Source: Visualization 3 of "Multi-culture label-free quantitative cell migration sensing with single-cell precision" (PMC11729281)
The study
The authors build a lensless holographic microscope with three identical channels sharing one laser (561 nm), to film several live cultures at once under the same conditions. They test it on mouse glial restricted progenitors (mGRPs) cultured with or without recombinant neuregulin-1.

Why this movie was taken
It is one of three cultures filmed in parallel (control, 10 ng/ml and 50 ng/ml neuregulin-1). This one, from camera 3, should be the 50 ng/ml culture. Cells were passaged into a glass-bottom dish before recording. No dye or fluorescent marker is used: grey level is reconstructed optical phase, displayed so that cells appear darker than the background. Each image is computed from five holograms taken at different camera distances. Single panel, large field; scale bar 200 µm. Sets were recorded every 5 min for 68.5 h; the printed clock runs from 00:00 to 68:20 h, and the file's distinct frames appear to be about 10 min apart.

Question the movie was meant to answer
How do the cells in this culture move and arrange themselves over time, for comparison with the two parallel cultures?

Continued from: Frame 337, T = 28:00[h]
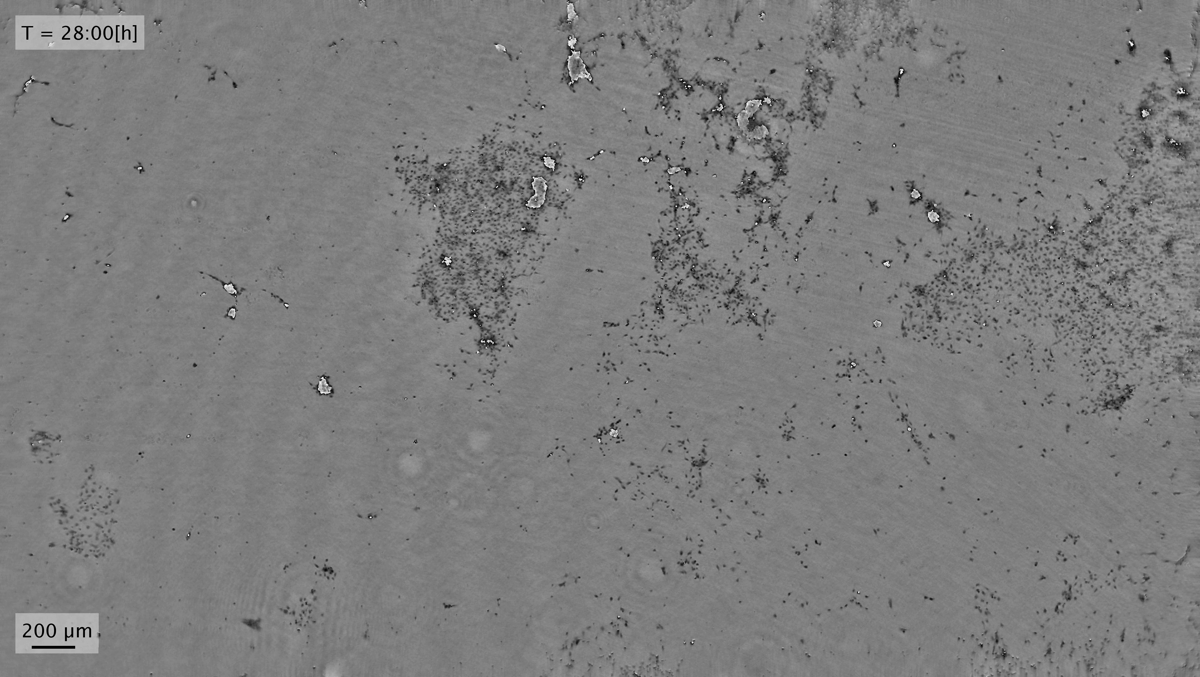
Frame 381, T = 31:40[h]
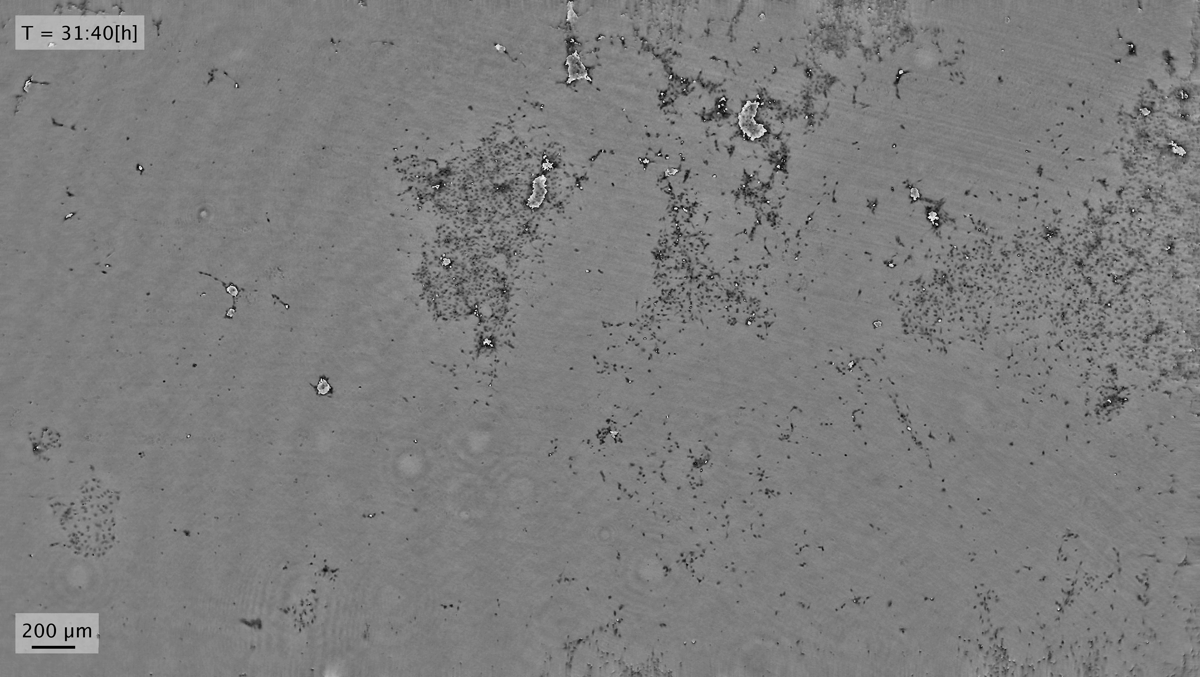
The progenitors in the upper network consolidate the newly joined masses into one cohesive body. Between about 28:40 and 29:50 the faint lower part of the curve becomes a sharply bounded, bright crescent, which then grows stubbier and stays a single body through 31:40. Cortical tension and cell-cell adhesion would shorten and thicken it this way, drawing in loosely attached material. Its persistent notch suggests that rounding is slow or that some substrate contacts still resist it. On the open substrate beside the island, two ragged, bright-cored clumps also become smoother and rounder, so rounding does not require a surrounding network.

Flatter groups keep loosening. The dense clump at the far field's lower edge opens into separate bodies around a small bright core, and the small patch near the isolated colony breaks into a sparser group. Cells there are probably crawling apart over short distances. The island keeps its outline, and the gap to the network remains open, so cohesion and dispersal still operate side by side.

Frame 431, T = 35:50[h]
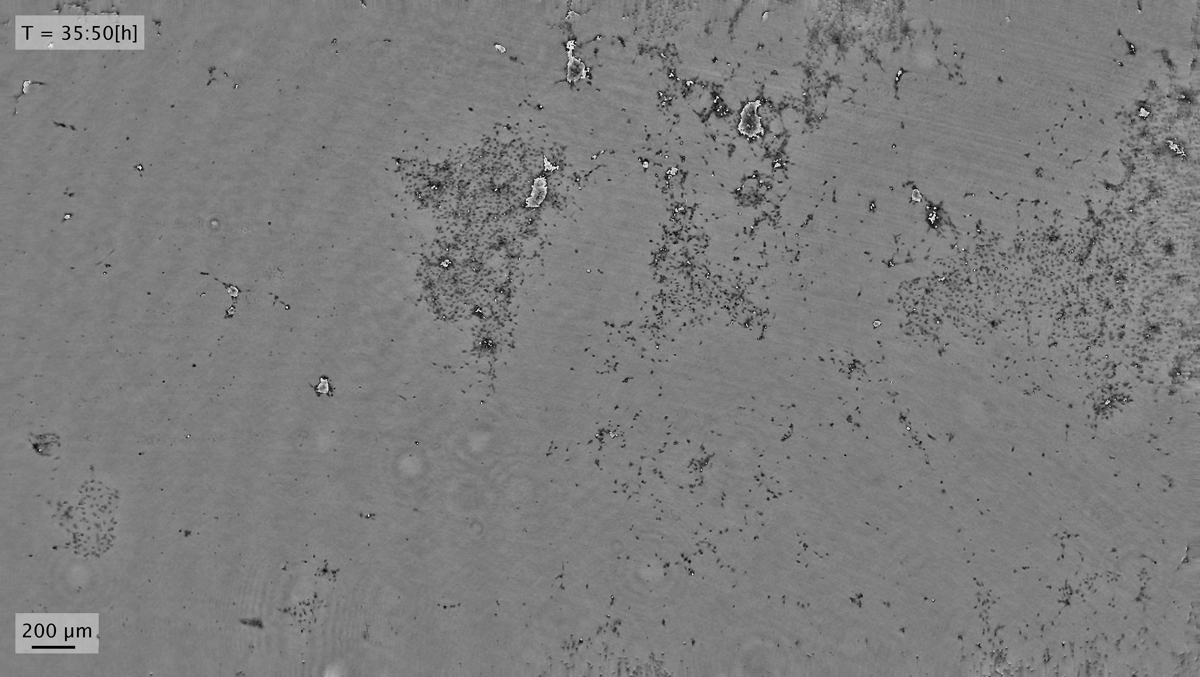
The progenitors in the upper network keep rounding their joined mass: the crescent's notch becomes shallower over several hours, leaving a broader, stubbier body that still has an indentation by 35:50. Its slow filling fits cells rearranging under cortical tension and cohesion, rather than a rapid elastic recoil. Just below it, loose cells settle into a ring-like cluster, probably by local crawling and adhesion.

Gathering also reappears in flatter groups. The small patch near the isolated colony, which had been loosening, draws into a compact, streaky clump by the end, so that dispersal was reversible. Dense foci also become more prominent in the far cell field. The bright-cored clump at that field's near edge, however, darkens and lengthens, consistent with thinning or partial spreading.

The island's fused aggregate changes little, and the island-network gap stays open. The cells' balance between cohesion and grip still shifts locally, without directed expansion.

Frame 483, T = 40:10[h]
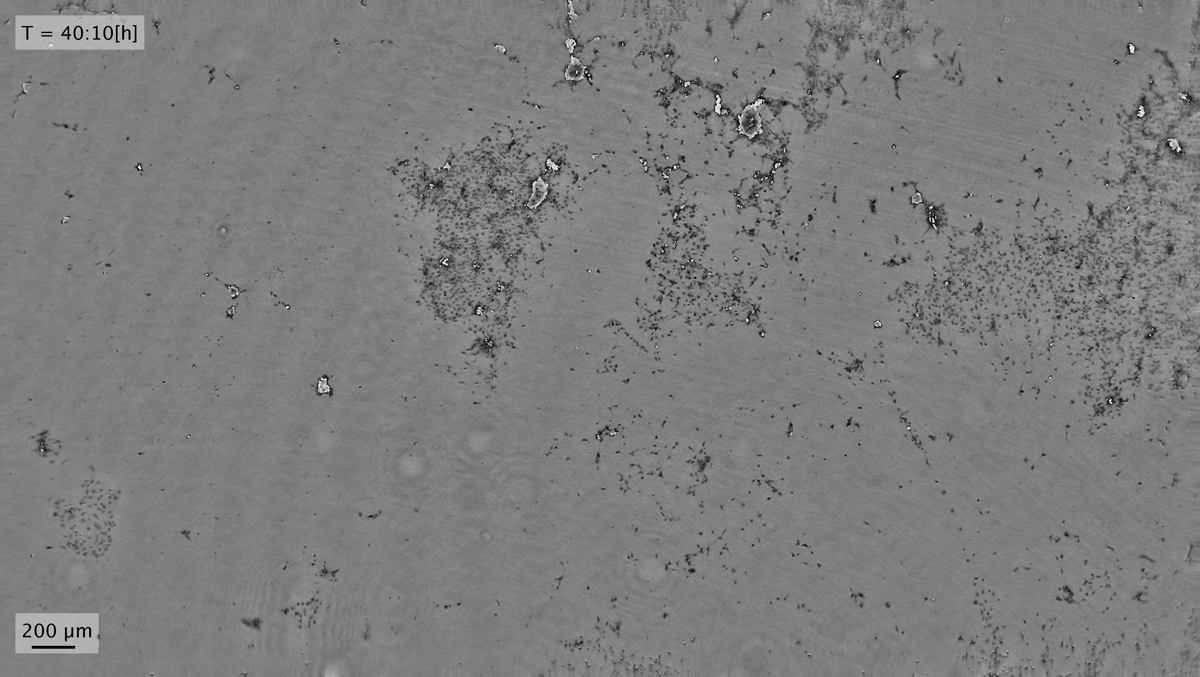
The progenitors finish rounding the joined mass in the upper network: its notch closes by about 37:20, and bright material then persists in its centre, as if cells were piling into a thicker core. This supports slow rearrangement under cortical tension and cohesion. The adjacent cord thickens into a bright-cored column from about 38:00, while the ring-like cluster below opens into a branching strand that runs up toward the mass. That ring was therefore transient, and tension between neighbouring groups may be redrawing it.

Off the foot of the lower network, loose cells line up in a narrow, straight row by about 38:40. A similar row persists below the far cell field. Glial precursors can migrate in chains, but cells following a groove in the substrate would look the same, and no clear advance along either row is visible.

The streaky clump near the isolated colony becomes granular again, while the island and its gap to the network change little.

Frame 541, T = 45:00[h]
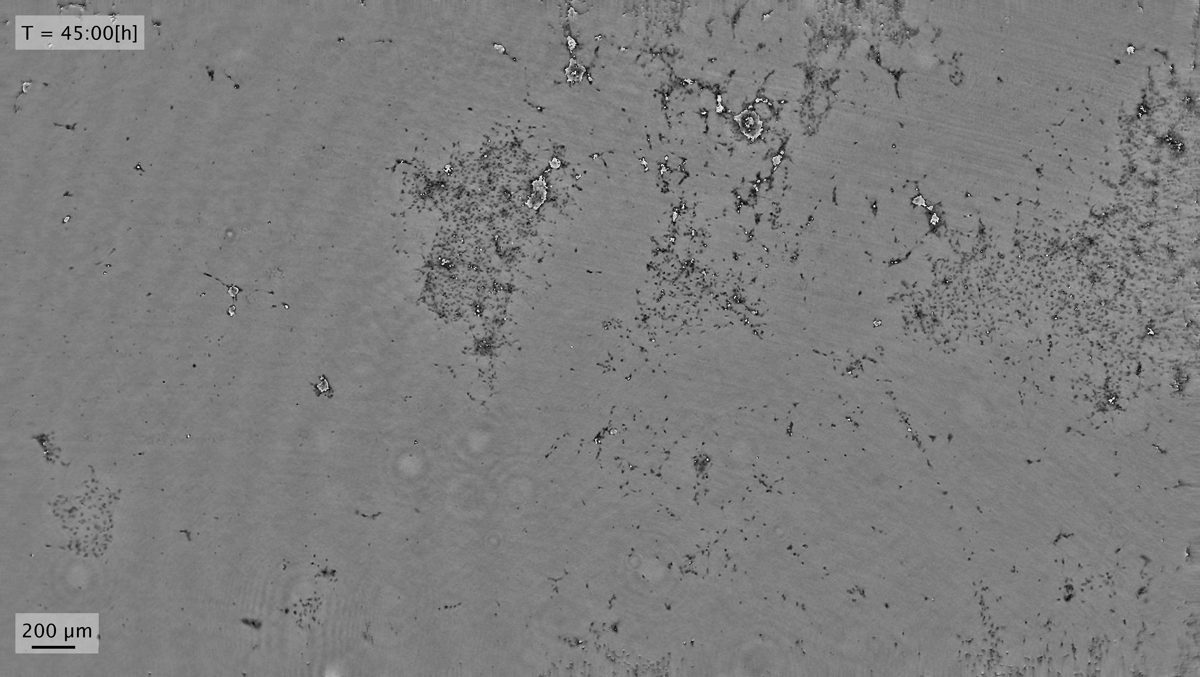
The progenitors again turn tension into thickness: in the upper network, the branching strand below the rounded mass condenses into a denser, beaded cord. A loose patch beside this strand at about 41:00 is drawn in by 42:40, and the cord then gains a bright upper node that persists. Cells are probably pulling together along their adhesions and piling up at nodes. The rounded mass keeps its shape and thick core, so its rounding looks stable.

Similar gathering occurs elsewhere. A bright-cored node forms at the lower network's trunk by 44:10, loose cells below the network tighten into a compact cluster, and the clump at the far field's near edge regains bright cores, reversing its apparent thinning.

The straight row at the lower network's foot breaks up by about 42:40, leaving scattered cells and a small cluster. Nothing had advanced along it, which argues against sustained chain migration, although the row below the far field persists. The island and its gap to the network hold.

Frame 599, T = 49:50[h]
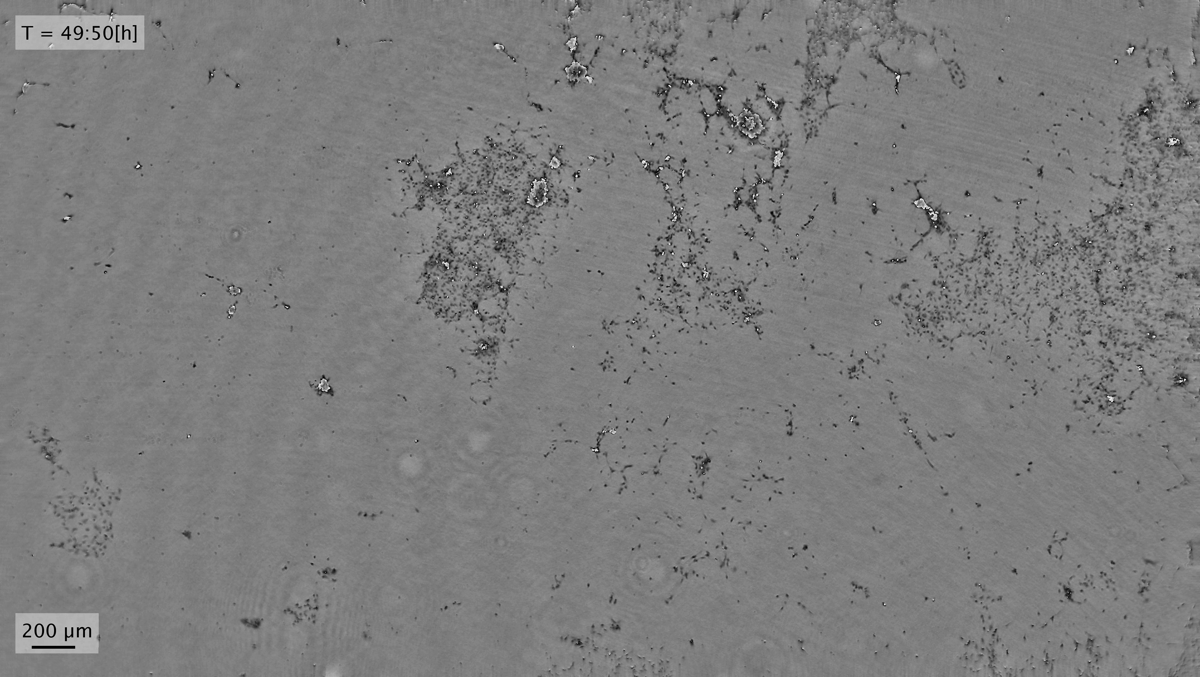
The progenitors now redraw their cords, linking some fragments while letting other connections go. At the head of the lower network's trunk, separate clumps pass through a small ring by about 47:20, then join into a forked cord continuous with the trunk. In the upper network, the beaded strand thins out below its bright node, leaving a compact node and a separate, looped cluster from about 48:20. Tension on a weak link would explain that split, so the strand's earlier condensation did not make it durable. The adjoining rounded mass stays round, but its edge turns ragged.

A small round cell-free gap opens near the island's lower end from about 47:20, with cells bordering it, probably because neighbours were pulled toward the dense focus beside it.

Elsewhere cells disperse: the clump beside the isolated colony opens into separate bodies from about 47:20, and the far field's lower-edge clump loosens around a bright core. The broad island-network gap persists, so motility remains local.

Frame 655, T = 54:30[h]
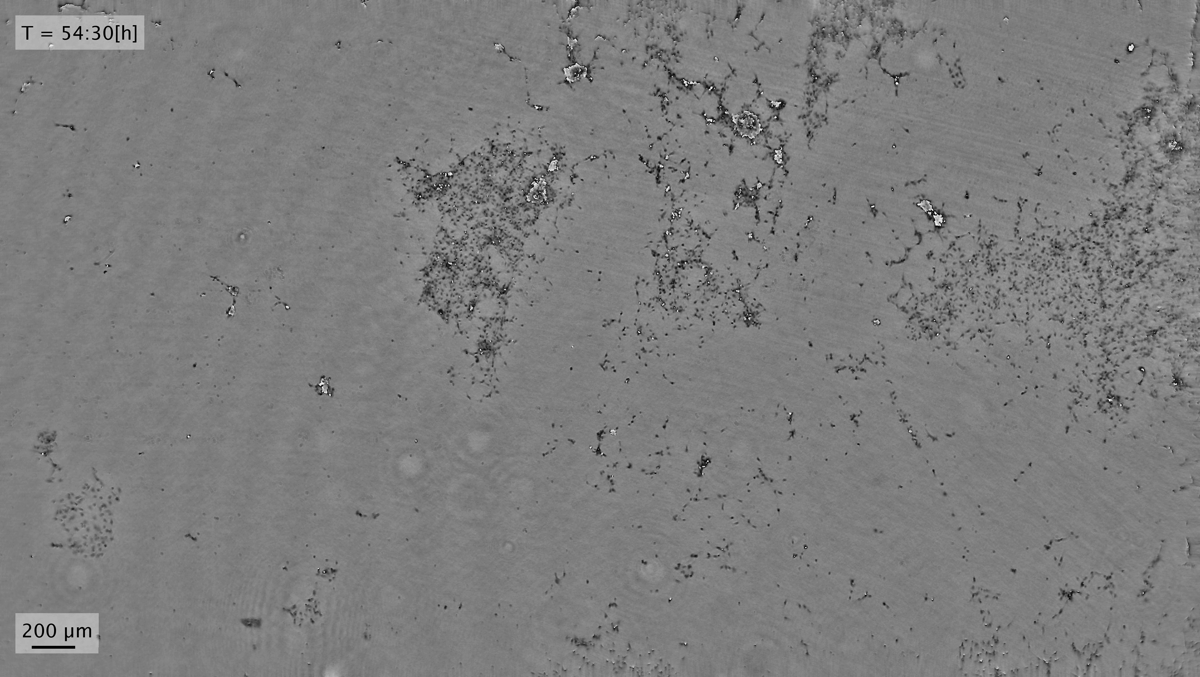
The progenitors keep trading one arrangement for another: the upper network's looped cluster closes into a compact, dark clump by about 53:00 and stays closed, as expected if tension along its adhesions drew the ring shut. The forked cord that had joined the lower network's trunk proves temporary. Its connection thins into separate cells and small clumps by the end, while cells in the lower network line up as an arch over a small gap from about 53:00.

Thick foci relax elsewhere. The cores at the island's lower tip and at the far field's lower edge become mostly dark, and the island's fused aggregate turns more ragged and less bright late on. Cells there are probably flattening or crawling out, although a slight focus change could also reduce phase wrapping in several places at once.

The clump beside the isolated colony tightens again, reversing its dispersal. The island-network gap remains open, so this remodelling still produces no net advance.

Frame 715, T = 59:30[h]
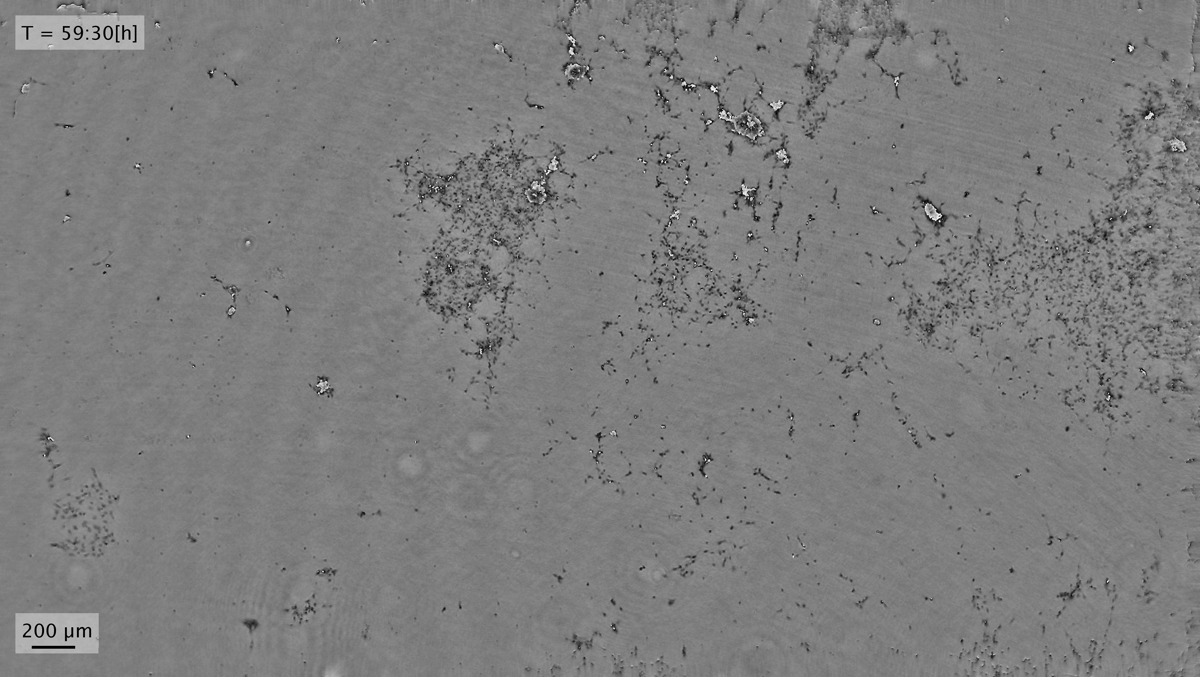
The progenitors return to thickening and rounding in their densest groups, while flatter groups loosen or open gaps. Near the far field, two bright bodies lying end to end fuse: their dark junction fills by about 55:50, the waist has nearly gone by 57:50, and the joined body shortens into a smooth oval by 59:30. Cells exchanging neighbours under cohesion and cortical tension would produce this sequence within a few hours. In the upper network, the dark clump left by the closed loop gains a bright core by about 57:50 and ends compact with short arms, as if cells kept piling inward while a few contacts still held it. The island's fused aggregate becomes more compact and bright again, so its recent raggedness was not lasting dispersal. A focus shift could add brightness, but not easily these shape changes.

Inside the island, rounded cell-free gaps become clearer along the flank facing the network, probably as cells are drawn toward their neighbours. The lower network's arch breaks into more scattered cells. The broad gap between island and network persists, so local remodelling still does not become collective advance.

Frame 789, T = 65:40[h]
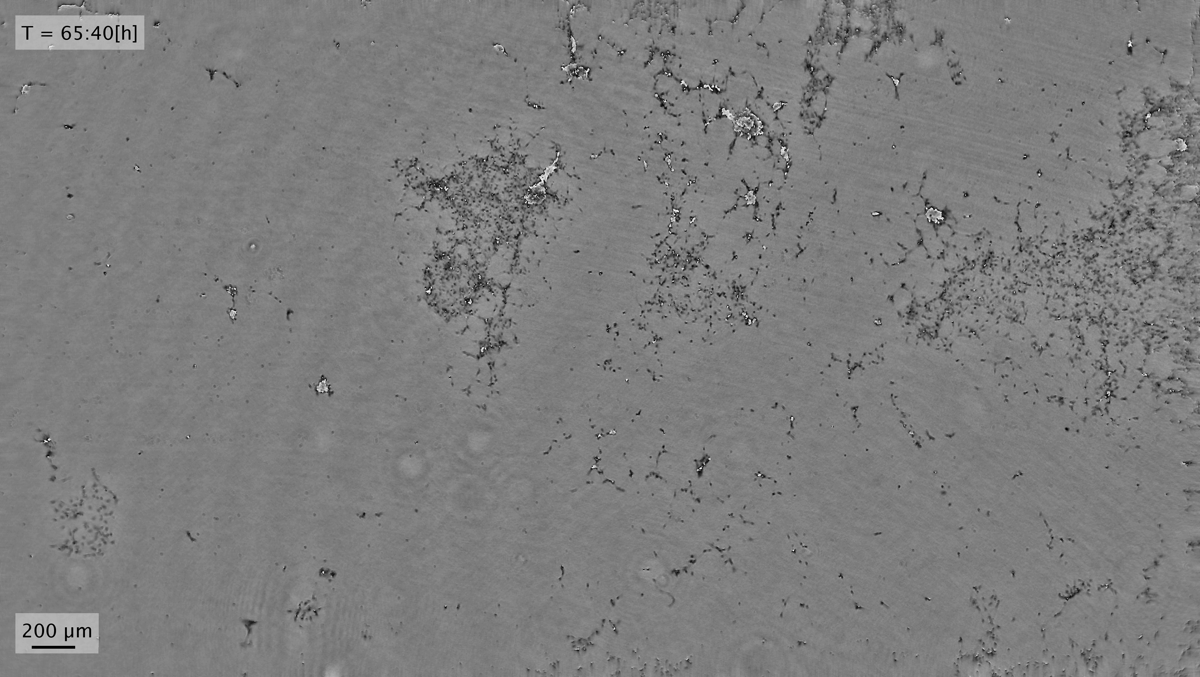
The progenitors now draw thick masses out along lines of cells, so compact rounding gives way to stretched, armed shapes. A smaller aggregate that sat between the island's fused aggregate and its outer corner lengthens into a narrow, bright wedge and reaches the larger body: the two are in contact by about 62:40, show a dark line between them again at 64:40, and touch once more at 65:40. Cells probably stretched along this axis under actomyosin tension between the larger body and a line of cells at the far end. The two have met but not merged, since the larger body stays round and ragged.

The smooth oval near the far field becomes shorter and rougher, with dark branches reaching outward, and the upper network's large mass also grows more irregular. Cells may be crawling out along these branches or regripping the substrate, so the oval's rounding was not a stable endpoint.

Flatter cells also gather: the lower network condenses around a central focus, and the far field's near side becomes more cord-like. The island's cell-free gaps remain, strung with cells at their edges, and the broad gap to the network stays open.

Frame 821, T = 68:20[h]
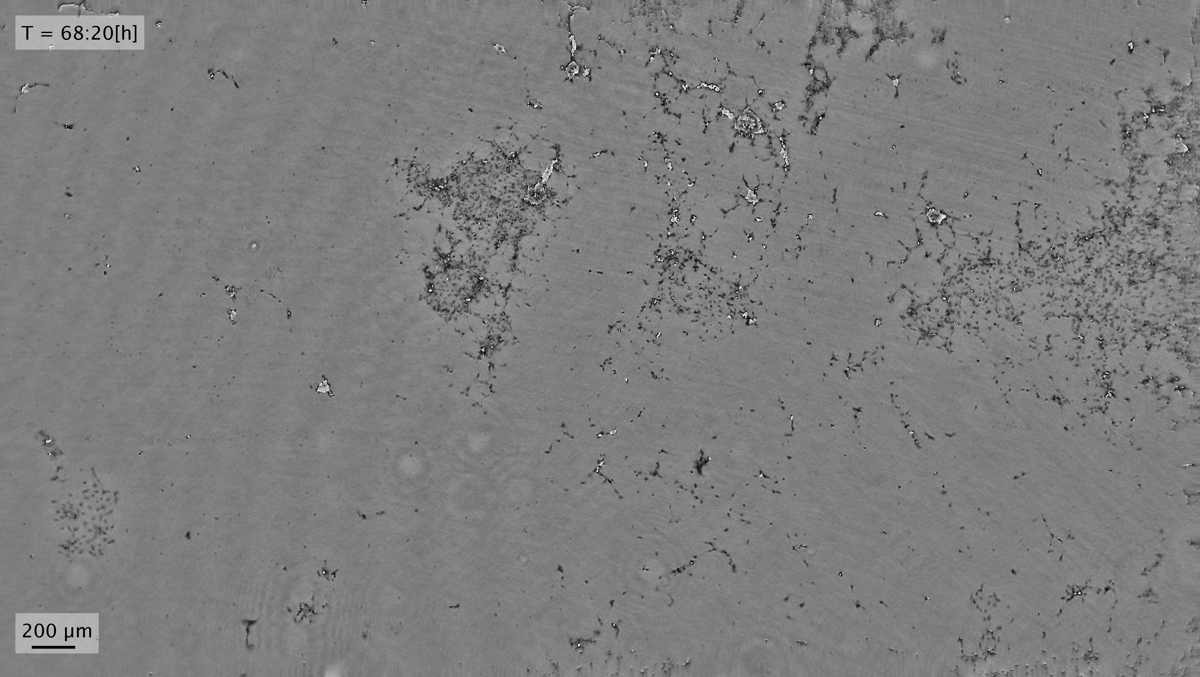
The progenitors end the movie still reshaping locally, with the thickest masses irregular and branched rather than settling into stable spheres. At the island's edge, the narrow bright aggregate shortens slightly but stays pressed against the rounder, ragged one, so the pair holds contact without fusing. The mass near the far field and the upper network's large mass keep thin lines of cells running outward to their neighbours, probably contacts under tension that resist rounding. Their darker centres cannot be read as thinning, because in a thick mass the wrapped phase repeats from dark to bright and back.

In the lower network, a dense focus on the side away from the island loosens by the end, probably as its cells separate. Below it, scattered cells form a small, branched node, so gathering continues too.

Over nearly three days, these cells have repeatedly gathered and dispersed without closing the island-network gap, which stays about half a millimetre wide. Adhesion, contraction and short-range motility fit this pattern; nothing in this culture alone ties any of it to neuregulin-1.

